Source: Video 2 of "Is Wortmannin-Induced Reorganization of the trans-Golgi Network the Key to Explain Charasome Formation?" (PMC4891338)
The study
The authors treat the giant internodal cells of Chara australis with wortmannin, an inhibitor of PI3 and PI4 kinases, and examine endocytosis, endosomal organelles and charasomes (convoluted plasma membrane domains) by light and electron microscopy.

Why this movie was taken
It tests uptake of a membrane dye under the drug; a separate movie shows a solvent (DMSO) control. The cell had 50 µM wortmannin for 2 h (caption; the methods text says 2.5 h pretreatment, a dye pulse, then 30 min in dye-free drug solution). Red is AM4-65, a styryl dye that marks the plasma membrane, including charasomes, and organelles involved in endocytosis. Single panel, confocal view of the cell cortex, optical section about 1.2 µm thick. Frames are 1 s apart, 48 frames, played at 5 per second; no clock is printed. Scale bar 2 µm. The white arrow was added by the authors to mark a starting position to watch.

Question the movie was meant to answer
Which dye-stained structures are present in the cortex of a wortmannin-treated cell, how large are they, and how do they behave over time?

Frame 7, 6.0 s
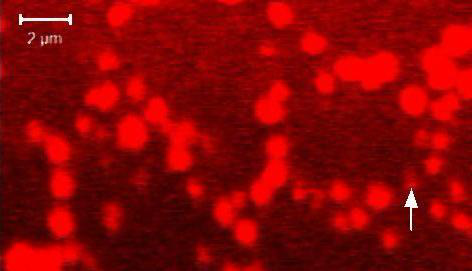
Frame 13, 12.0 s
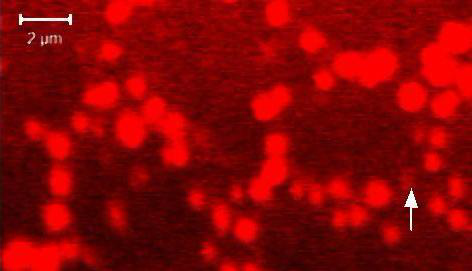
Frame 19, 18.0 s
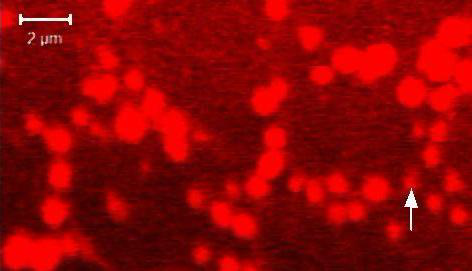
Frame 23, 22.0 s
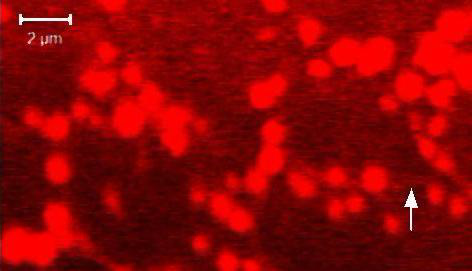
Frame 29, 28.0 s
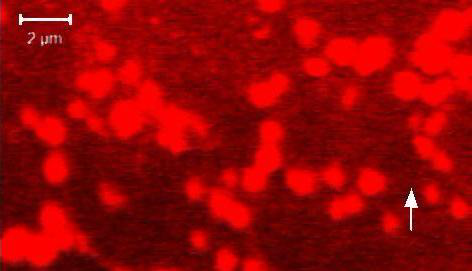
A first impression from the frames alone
Evenly spaced row opens on both sides at once: the end bodies recoil in opposite directions while the middle body stays put. Seen: for the first 18 s the three bodies keep a nearly constant centre spacing of about 1.4 µm despite the shared drift. Between 18 and 20 s the lowest body shifts about 0.4 µm to the clump, the top body shifts about 0.4 µm the other way toward its small satellite, and the middle body hardly moves, so both gaps widen together. The notes report only the lower half of this. Inference: opposite displacements about a fixed centre do not fit drift or uniform flow. They fit release of a shared link (a tether, thin membrane bridge or cortical filament), or two separate pulls that happen to coincide.

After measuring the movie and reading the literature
Two neighbouring organelles hop apart, probably by chance
In one drug-treated giant algal cell, the outer two of three dye-stained bodies in a row shifted in opposite directions within about two seconds while the middle one barely moved, but such openings were no more common in the movie than chance predicts and the gaps did not stay open.

The deciding tests for recoil, a laser cut or fast unsaturated imaging with an actin marker, cannot be run on this movie. What can be tested is whether the shift is real and whether it is unusual.

It is real, in 1 trio of 1 cell. In this wortmannin-treated Chara cortex the top body's inner edge moves -0.27 µm between frames 19 and 20, and the bottom body's inner edge moves the other way, +0.31 µm at frame 20 and +0.55 µm at 21. The middle body stays within 0.06 µm over frames 20-23; edges scattered by 0.03-0.08 µm before. Automatic tracks agree: about -0.22, +0.30 to +0.39 and +0.04 to +0.08 µm. Field motion was ordinary at that second, so drift does not explain it.

The recoil reading is not supported. The top body finishes in one interval; the bottom one takes about three and jogs sideways a second earlier. The top facing edge is back to baseline by frame 29, and the lower spacing returns to 1.31-1.40 µm by frames 43-48. Against me, the top-middle centre spacing stays at 1.51-1.64 µm, although the top body has by then merged with its satellite.

Such openings are not in excess. Searching every roughly straight trio, the test recovers this one and finds 2 openings in 167 or 152 candidates, depending on filter, against 2.06 or 1.46 expected when tracks are shifted in time (0.15 µm threshold; at 0.18 µm, 2 against about 1.0, P 0.25-0.30). Earlier trio tests missed the target and are discarded. Pairs stepping apart number 6, against 11.6 or 5.9 expected. Two events cannot exclude one true break.

Chance is not the whole story. Neighbours step in the same direction more often than expected with the finer filter (48 against 31; 53 against 41), though not with the coarsest (21 against 19). Some local co-motion or leftover drift may exist. It does not favour moving apart.

The authors already describe larger organelles in this movie moving in saltatory fashion between rests, and suggest they are compact trans-Golgi networks. All eight figures and the supplementary scheme were viewed; none shows movement. The three bodies look larger than the stated 700 nm, but clipping inflates them, so their identity is open. In the DMSO movie 31 of 37 tracks barely move, in one cell at a slower rate.

Seen: one paired opposite shift. Inferred: coincidence of two ordinary hops, about 75%. Untested: what drives them. Only the description of this one pair is new.

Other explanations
(a) Release of a link along the row (membrane bridge, tether, filament), about 10%. For: onset within 1 s, opposite directions, middle body nearly still, top-middle centre spacing stays wide; tubule continuities between endoplasmic MVBs seen in Fig. 3E, though not between cortical bodies. Against: one-interval versus three-interval time course, bottom body jogging a second earlier, top facing edge and lower spacing returning, no excess of openings. Deciding tests (laser cut, faster unsaturated imaging, actin marker) cannot be run here. (b) Shared local cause, e.g. an unstained mitochondrion or chloroplast edge pushing in the packed cortex of Fig. 4E, about 12%. For: the same-direction excess above. Against: nothing unstained is imaged; the satellite beside the top body moves less than 0.1 µm. (c) Drift, scan or focus artefact, about 3%. Against: ordinary field motion and no step in the satellite.

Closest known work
Nearest: PMC4891338 (opened), same movie, saltatory motion alternating with rest; what is left as new is only the description of one opposite paired shift. PMC8211606 (opened, passages): Chara endosomes make 'wiggling, probably saltatory' movements in 100 µM cytochalasin D; same kind of motion, but endoplasm, another dye, no pairs. PMC5853478 (opened, passages): Golgi-ER tethering tested by optical tweezers in plant leaf cells; shows tethers exist, but pulled, and not a row of cortical bodies. PMC4493373 and PMC12086157 not opened (abstracts only).

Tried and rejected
A check edge tracker ran off the outer edges; replaced in a check. A check step list contains identity swaps; not used for rates. A check separating test found 0 but missed the target; discarded. Trio tests in checks also missed the target because the middle body's track broke (37) or jumped 0.19-0.35 µm after gap closing with the finer filter (38); their trio counts are not used. The coarser filter and track memory of a check recovered all three bodies. The finer filter's middle-body jump disagrees with edges and coarser tracks, and I treat it as a linking error. Reference bodies wander 0.2-0.4 µm over the movie, so late slow trends are weak. Exponential relaxation was not fitted: the top step is one frame long. Literature searches gave no closer case.

